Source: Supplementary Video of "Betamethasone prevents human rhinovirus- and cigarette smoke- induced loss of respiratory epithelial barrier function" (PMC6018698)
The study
The authors grow primary epithelial cells taken from the inferior nasal turbinate of adults during routine nasal surgery, and use them, alongside a human bronchial cell line, to test how factors such as cigarette smoke extract, house dust mite extract, interferon-gamma and rhinovirus act on the epithelial barrier.

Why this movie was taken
It is part of the basic characterisation of the primary nasal cultures, which were examined after 21 days at an air-liquid interface; no damaging factor or drug is mentioned for it. It is a single greyscale view with no stain or fluorescent marker described. The methods give a 100x oil immersion objective, a stage heated to 37 °C and a high-speed camera recording ciliary activity at 300 frames per second. The file has 500 frames; its playback rate, any frame skipping and the total real time are not stated. There is no scale bar or clock. Whether the donor was allergic is not stated.

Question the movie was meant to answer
Do the cultured cells show ciliary activity, and if so, at what frequency and where in the field?

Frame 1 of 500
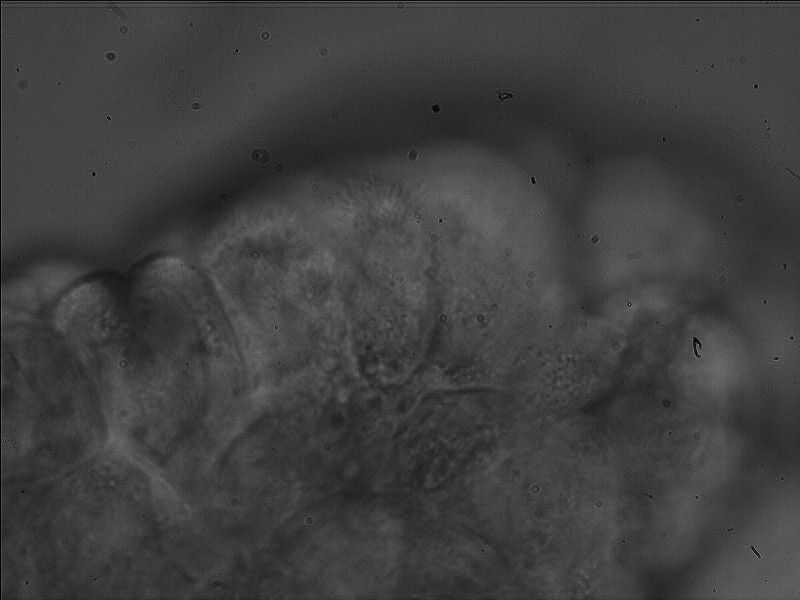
These are human nasal epithelial cells, grown from inferior turbinate and differentiated for 21 days at an air-liquid interface, where exposure to air drives basal cells to become ciliated and secretory cells. In the airway, each multiciliated cell carries a couple of hundred motile cilia anchored on apical basal bodies. ATP-driven dynein arms slide the microtubule doublets of each axoneme, bending the cilium in a power and a recovery stroke, and coordinated strokes move mucus and trapped particles along the epithelium. In other work, human airway cilia near 37 °C beat at roughly 10 to 15 Hz, so 300 frames per second would give some 20 to 30 images per cycle. The movie asks whether, where and how fast these cells beat.

The cells form a cohesive, multicellular mass whose free margin bulges into the medium, with boundaries still visible between neighbours. Two adjacent regions along the upper margin bear a fine, hair-like fringe, best resolved on the more central one, which is probably ciliated apical membrane. The domed cells beside them look smooth; they may be secretory or immature cells, or have cilia outside the thin focal plane. Granular cytoplasm suggests vesicles or other organelles. One still cannot show beating, so the cilia's activity remains open.

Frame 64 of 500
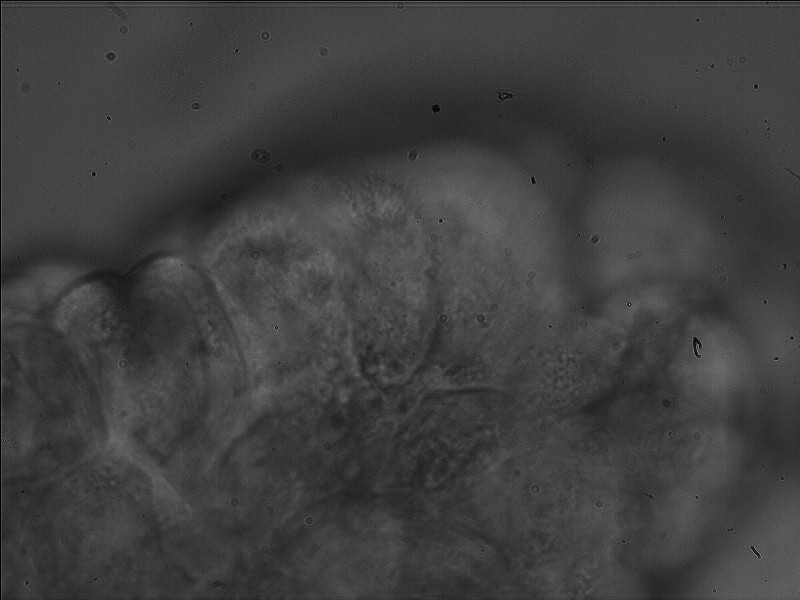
The multiciliated tuft at the centre of the margin is beating, the first evidence that these cultures carry working axonemes. Its cilia keep changing posture while the cell below barely shifts: the strands begin splayed and hair-like, later stand out as darker, more upright shafts, and now look short and speckled, as expected if they are bent over or pointing partly along the optical axis. Because this reshaping stays within the tuft, drift or a focus change across the whole cell mass is an unlikely cause; dynein-driven bending is the best explanation, although power and recovery strokes are not resolved.

If no frames were skipped, this interval lasts about 0.2 s. Cilia on the side facing the fringed neighbour shorten around frames 10, 37 and 61, two full beats at nearly 12 Hz. Those on the far side seem slower, with one cycle of about 33 frames, or 9 Hz.

The neighbouring fringe shows no stroke by eye, yet its cell varies faintly in brightness at about 15 Hz. With only three cycles, its activity is still uncertain. The smooth domed cells show no moving cilia.

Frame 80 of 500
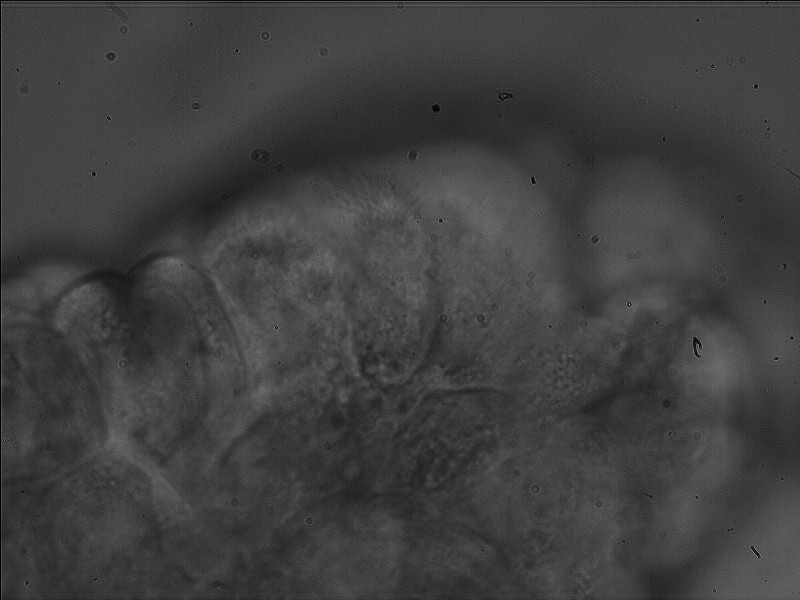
The tuft carries its cilia through part of a beat: cilia that were bent over or seen nearly end-on swing out into the focal plane. The short, speckled tuft becomes fine strands that fan out, many leaning toward the neighbouring fringed cell. Most of this unfolding comes early, and the strands then stay extended with smaller changes. Dynein sliding against the basal-body anchorage would produce this motion, and the still cell body and boundaries argue against drift. Many strands shift together, suggesting partial coordination, but power and recovery strokes cannot be assigned because the direction of fluid flow is unseen.

If no frames were skipped, this took about 53 ms. The cilia facing the neighbour have not regained their starting posture, as expected for roughly six tenths of a beat near 12 Hz. The adjacent fringe shows no stroke by eye, and the smooth domed cells remain still.

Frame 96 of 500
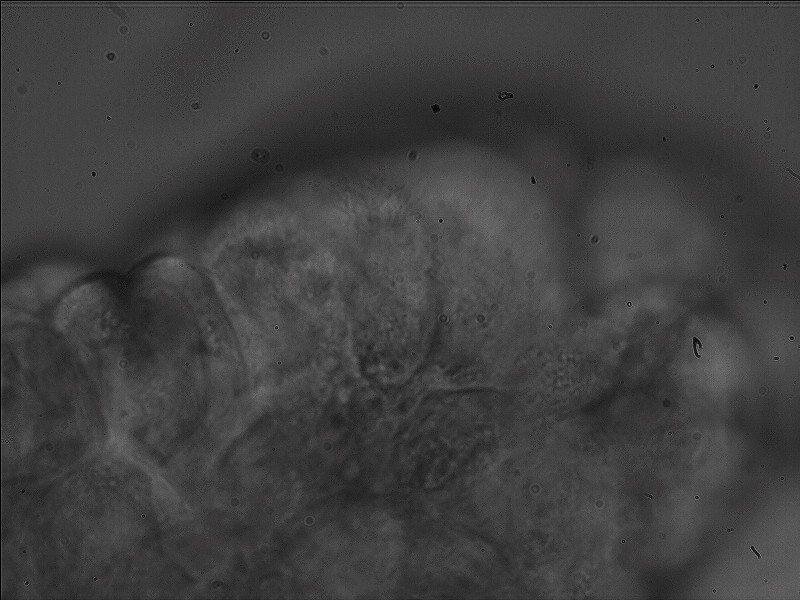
The tuft keeps beating: its cilia leave the extended fan, fold short and begin to extend again, with the cell body and boundaries holding still. The long strands leaning toward the fringed neighbour lose definition early, as if they bend or swing out of the thin focal plane. They then reappear as shorter, darker shafts and finally spread into a fine, splayed tuft. Repeated reshaping with no lasting displacement fits ongoing cycles of dynein-driven bending better than a single passive deflection by fluid. Strands within the tuft point in different directions at the end, so their coordination is probably only partial.

If no frames were skipped, these changes take about 53 ms, around six tenths of a beat. The cilia facing the neighbour are shortest near frame 87, about 26 frames after their previous fold, which fits a beat between 11 and 12 Hz. The adjacent fringe shows no stroke by eye, and the smooth domed cells still show no ciliary motion.

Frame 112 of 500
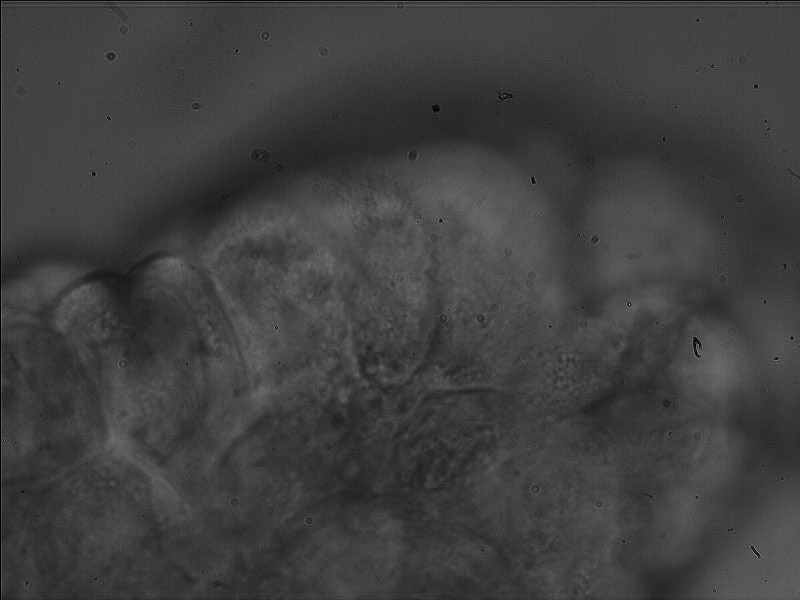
The tuft is still beating. Its cilia swing through another set of postures while remaining rooted in a still apical surface, as expected for axonemes that bend above basal bodies held by the cell cortex. On the side facing the fringed neighbour, the fine splayed cilia first sharpen into distinct, slanted shafts. These are fully extended near frame 101, then shorten, lose definition and begin to gather into a more upright tuft. The cilia on the far side change posture less than those near the neighbour, although cilia beating along the optical axis would also seem to move less.

This posture does not repeat the extended lean of 32 frames ago on the neighbour's side; the cilia there are now folding, as expected if their beat takes about 26 frames. The resemblance is a little closer on the far side, where the rhythm seems slower. The two sides of the tuft are therefore probably not locked together.

The neighbouring fringe shows no stroke that can be followed, and the smooth domed cells remain still, so clear beating is still confined to the tuft.

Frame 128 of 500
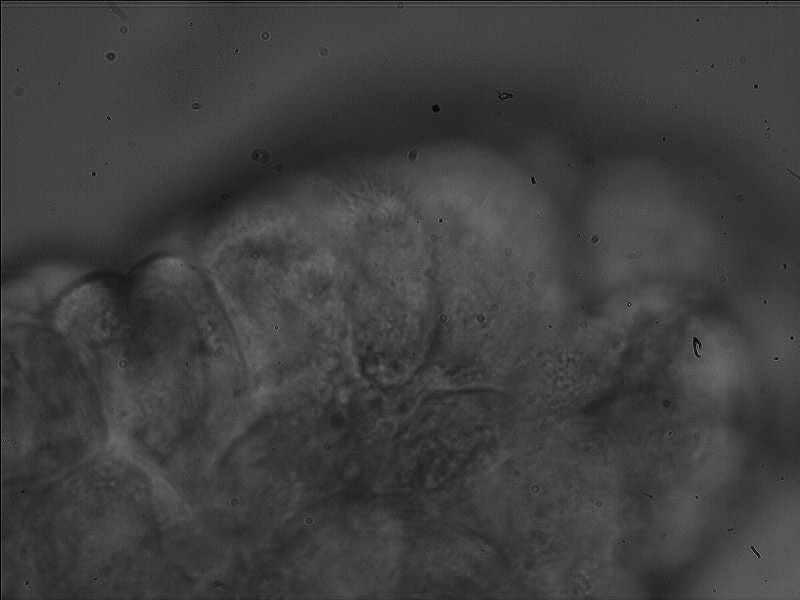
The tuft goes through another round of ciliary bending and ends with its cilia raised in a fine, open fan. Cilia on the side facing the fringed neighbour first draw into short, dark, hooked shafts, then straighten and splay within a few frames. They next lean toward that neighbour as long, thin strands, and the whole tuft finally looks brush-like. The quick change from hooked to straight is what active axonemal bending would produce, although cilia tilting through the thin focal plane could exaggerate it.

The hooked posture falls near frame 117, about 30 frames after the previous fold, and the new fan comes some 28 frames after the last full extension. If no frames were skipped, this beat took about 93 to 100 ms, a little longer than the ones before it, so timing varies from beat to beat.

The neighbouring fringe shows no stroke that can be followed, and the smooth domed cells stay still.

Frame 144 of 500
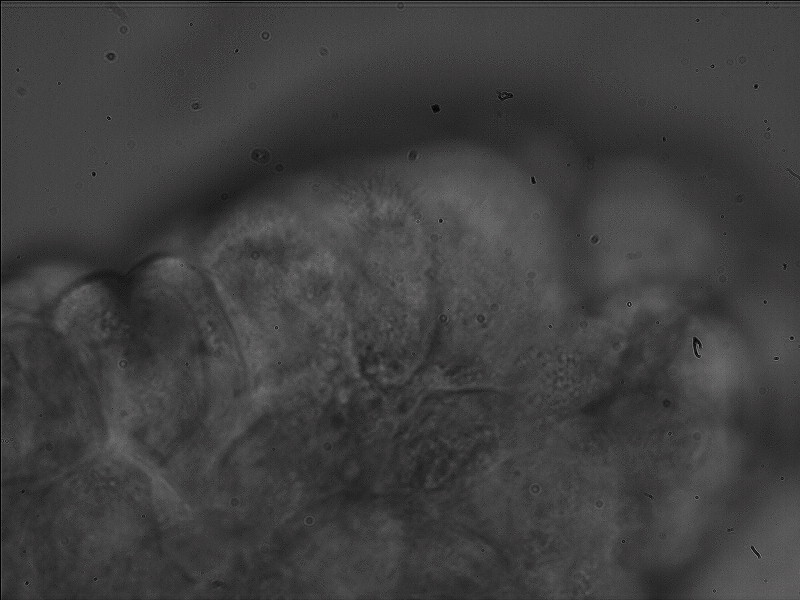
The tuft is still beating, and its cilia now pass from the open fan through an extended, leaning phase into a shorter, less spread posture. Cilia on the side facing the fringed neighbour stay splayed and slanted at first and reach toward that cell about midway. They then shorten and fade, leaving the clearest upright strands on the tuft's far side. This side-to-side difference suggests that cilia across the tuft are at different phases, although those fading could simply have bent out of the thin focal plane. The apical surface and cell boundaries hold still, so the axonemes, not the cell, produce the motion.

The cilia facing the neighbour are shortest near the end, about 26 frames after their previous fold. If no frames were skipped, that is one beat in about 87 ms, or 11 to 12 Hz, back to the pace of the earlier beats. The neighbouring fringe still shows no stroke that can be followed, and the smooth domed cells remain still.

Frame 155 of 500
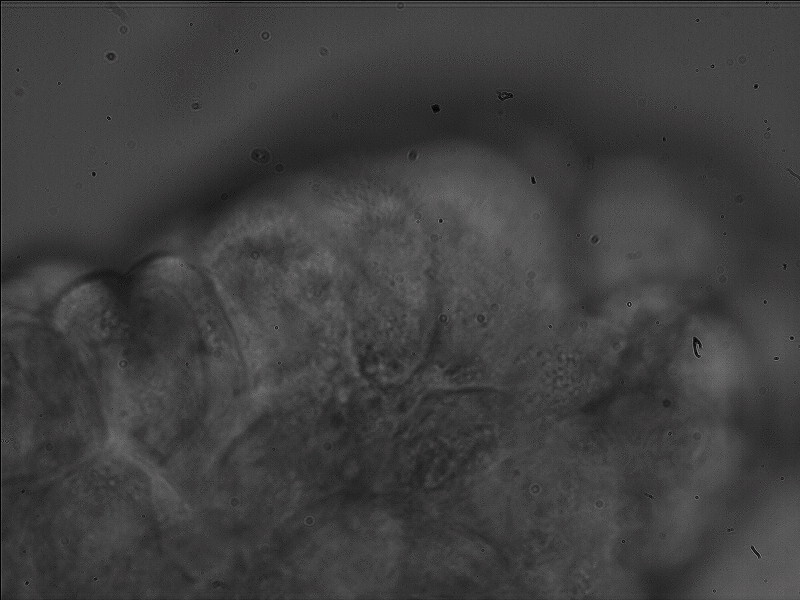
The tuft keeps beating, and the cilia facing the fringed neighbour swing out from their fold in one movement. They start as dark, curved, upright shafts, steepen outward and soften over the first few frames, and by mid-interval lie extended as slanted strands. They then stay out, ending as fine, faint strands leaning toward that neighbour, while the apical surface and cell boundaries stay put.

If no frames were skipped, the interval lasts about 37 ms, under half a beat, and the swing itself takes only about 20 ms. The strands sharpen and blur briefly along the way, probably because cilia cross the thin focal plane at slightly different moments; these flickers are not separate beats. The far-side cilia reach a fold of their own only as the near-side ones become fully extended, so the two sides are out of step here.

The neighbouring fringe shows no stroke that can be followed, and the smooth domed cells remain still.

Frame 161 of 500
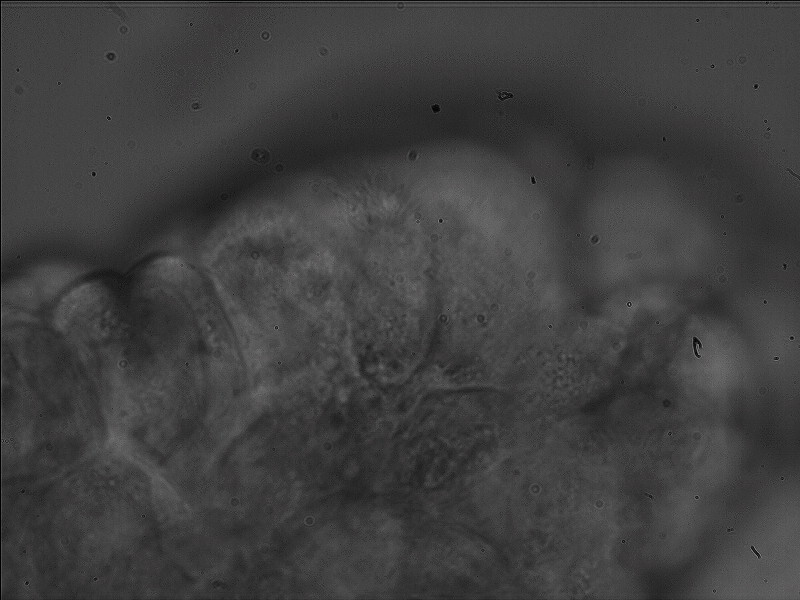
The multiciliated cell carries its cilia through what looks like one continuous part of a stroke, rising from a lean toward the fringed neighbour into a more upright, open tuft. The fine, low-slanting strands change little at first. Around mid-interval they steepen and sharpen, and they end as distinct, dark shafts, some curved, while the apical surface below stays put. The curvature suggests dynein-driven bending along the axoneme rather than stiff rods tilting, although movement into the thin focal plane probably adds to the sharpening.

If no frames were skipped, this takes about 20 ms, or a fifth to a third of a cycle at the 10 to 15 Hz known for human airway cilia. One partial swing is compatible with that range but cannot measure the frequency. It could belong to either the power or the recovery stroke, since no transported particle shows the flow direction. The neighbouring fringe and smooth domed cells show no clear ciliary motion.

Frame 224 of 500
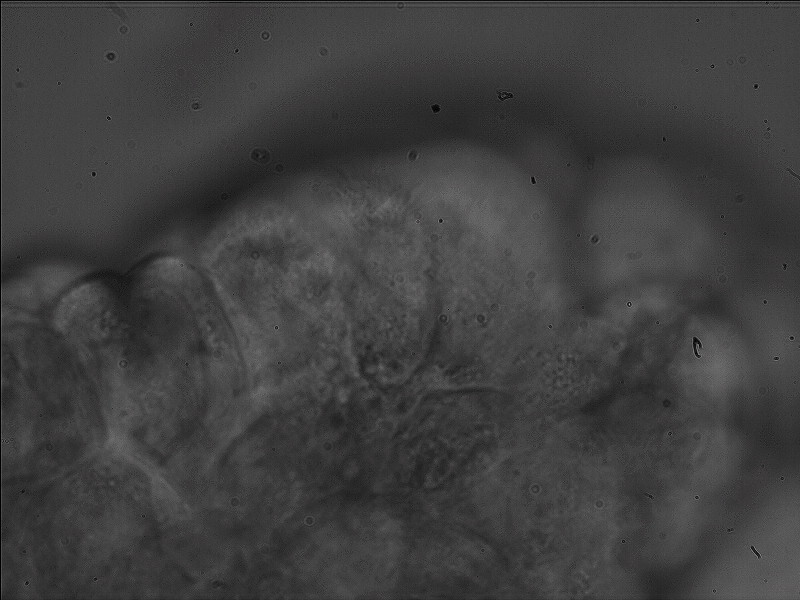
The tuft keeps beating through a longer stretch with no sign of pausing, which implies that its axonemal dyneins are still supplied with ATP. Cilia facing the fringed neighbour start as dark, upright shafts, open into a fine fan, shorten into a speckled tuft, then extend again as slanted strands toward the neighbour before shortening and fading once more. The apical surface beneath stays still.

These cilia are shortest near frames 166, 194 and 219, two beats of 28 and 25 frames. If no frames were skipped, that is about 11 Hz, within the 5 to 17 Hz found in other human nasal cultures at 37 °C [PMC12193728]. The intermediate frames show no extra strokes, so a multiple of this rate is ruled out. Far-side cilia follow a looser timing of their own.

The neighbour's fringe makes no stroke that can be followed, but its cell again varies faintly in brightness at roughly 15 Hz, unlike the cells around it. Its cilia may be beating above or below the focal plane. The smooth domed cells remain still.

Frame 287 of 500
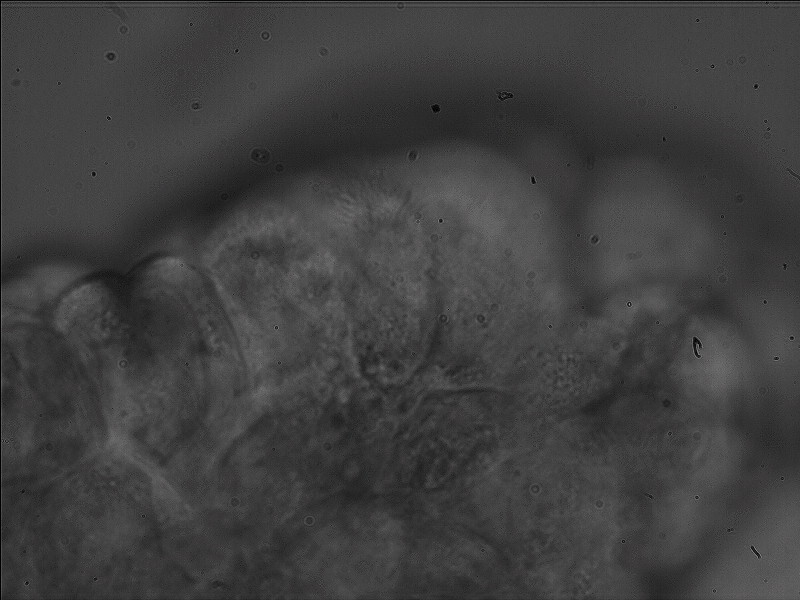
The tuft beats on through this longer stretch, about 0.2 s if no frames were skipped. Cilia facing the fringed neighbour rise from the short, faded tuft into a fine, open fan, fold short, lean out again as dark strands, fold once more, and finish as distinct, splayed shafts. The apical surface stays still beneath them, so the axonemes keep bending on a firm basal-body anchorage.

These cilia are shortest near frames 245 and 273, 26 and 28 frames after the preceding folds, which keeps them at about 11 Hz. Fans some 52 frames apart are two beats apart. On the far side the cilia are at one extreme near frames 227 and 259, 32 frames apart, or about 9 Hz. The two halves of the tuft thus beat at different rates and drift in and out of step.

The neighbour's short fringe shows no stroke, but the faint 15 Hz variation persists across its cell. That rate differs from both rates in the tuft, so the tuft is probably not driving it. The smooth domed cells remain still.

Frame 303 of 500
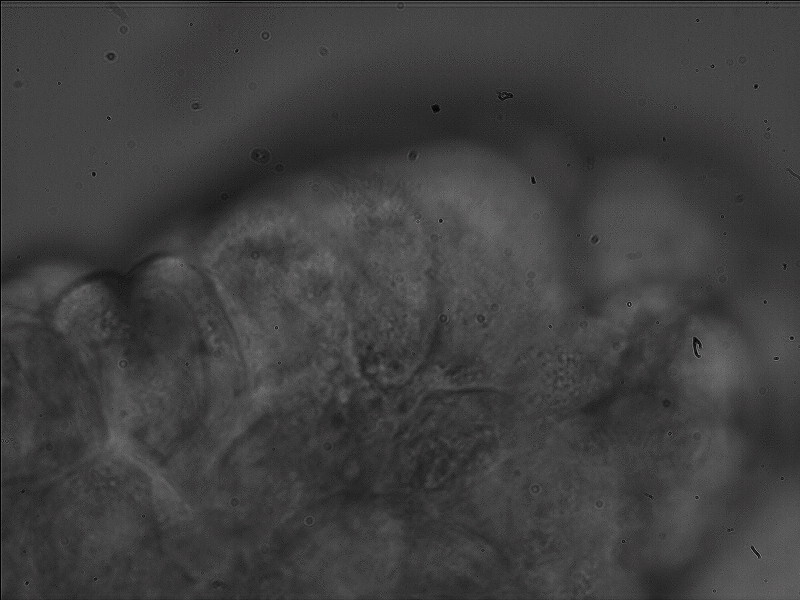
Cilia in the tuft go from splayed to short and speckled, as expected if their axonemes bend over or turn partly along the optical axis. The distinct shafts leaning toward the fringed neighbour soften early, gather into short, dark, upright cilia after mid-interval, then thin out and fade as they start to swing out again. If no frames were skipped, this takes about 53 ms. The sharper appearances at the start and after mid-interval belong to two parts of one beat, the extended and the folded cilia, so their spacing is not a beat period. The fold itself, near frame 298, comes about 25 frames after the previous one, which fits roughly 12 Hz.

The apical surface and cell boundaries hold still, so the motion again belongs to the cilia. The neighbour's short fringe keeps its outline and makes no stroke that can be followed. The smooth domed cells remain still.

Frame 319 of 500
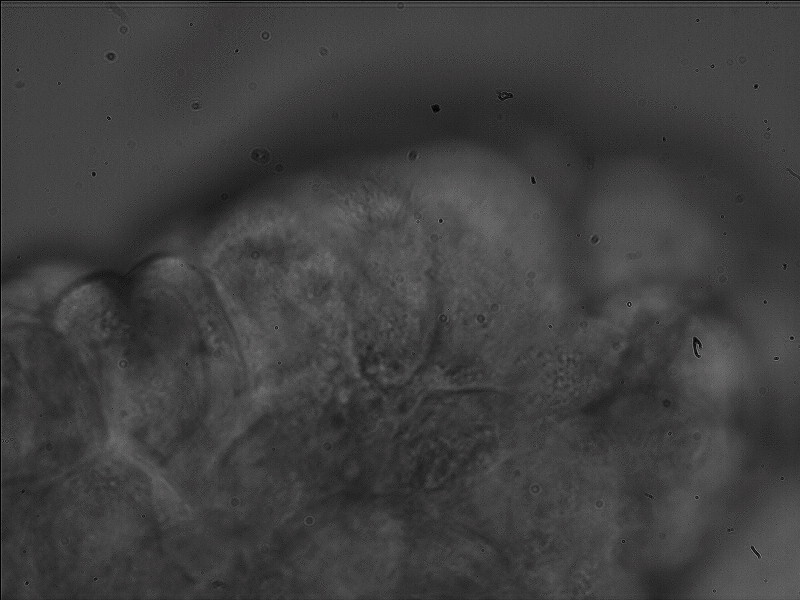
The tuft's cilia rise, sweep toward the fringed neighbour and come back more upright, the clearest ordered sequence so far. The short, speckled tuft opens early into splayed, curved strands. These then lower into long, slanted shafts, fade, and end as distinct, more upright cilia, while the apical surface stays put. In other cilia, the recovery stroke bends low and sideways near the cell surface. The fading between lean and upright could be such a phase leaving the thin focal plane, but with no flow visible this is a guess.

If no frames were skipped, the faded and open postures each recur after about 13 frames, or 43 ms. That is half the beat of about 26 frames already followed on this side, so cilia pass through similar postures twice per beat, once outward and once back. Full extension near frame 309 comes about 25 frames after the last one, again close to 12 Hz.

The neighbour's fringe and smooth domed cells show no clear stroke by eye.

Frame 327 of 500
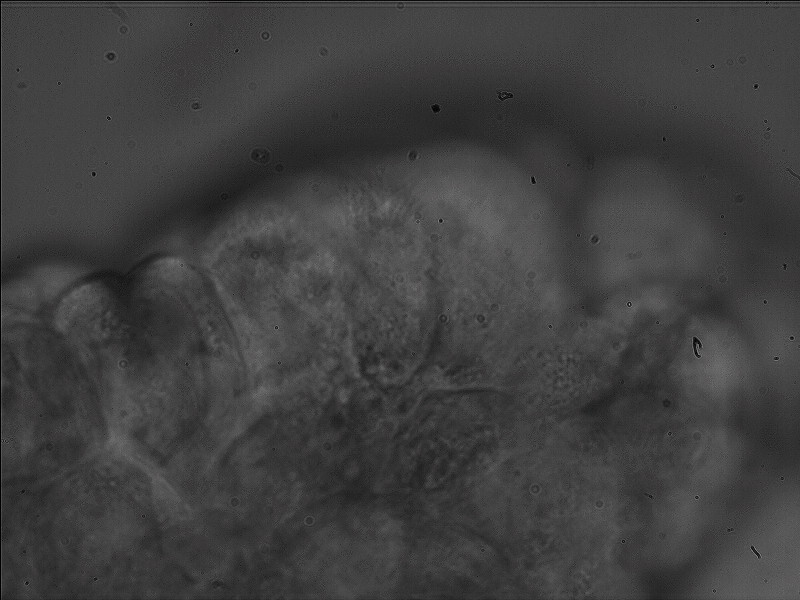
The tuft carries its cilia through the folded part of a beat. Strands facing the fringed neighbour start slanted and distinct, draw together into short, dark, partly curved shafts near mid-interval, then soften into a faint, compact tuft. Active axonemal bending fits this best, since the apical surface and cell boundaries stay put.

If no frames were skipped, this takes about 27 ms, or a third of a beat. Successive images show gradually changing postures, which argues against a very fast beat. The fold near frame 322 comes about 24 frames after the previous one, or roughly 12 Hz.

The neighbour's fringe and the smooth domed cells show no clear stroke by eye.

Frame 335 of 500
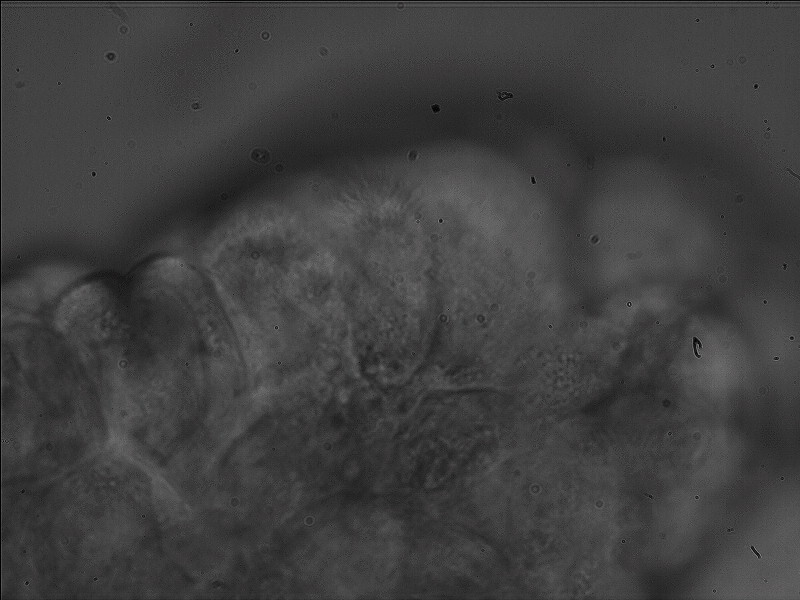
The tuft swings its cilia out of the compact posture, through a lean toward the fringed neighbour, and up into a broad open fan. Short, upright shafts on the neighbour's side first thin and soften, reappear just before mid-interval as long, dark, slanted strands, steepen and curve, and finally spread as many fine cilia. The apical surface stays put, and the bend along individual shafts again points to dynein-driven axonemal bending, probably helped into view as cilia enter the focal plane. By the end, cilia across the tuft radiate in different directions, so they are probably not all in one phase.

If no frames were skipped, this takes about 27 ms. The cilia facing the neighbour are fully extended at the end, about 26 frames after their last full extension near frame 309. That is one beat in about 87 ms, or 11 to 12 Hz.

The neighbour's fringe and the smooth domed cells show no clear stroke by eye.

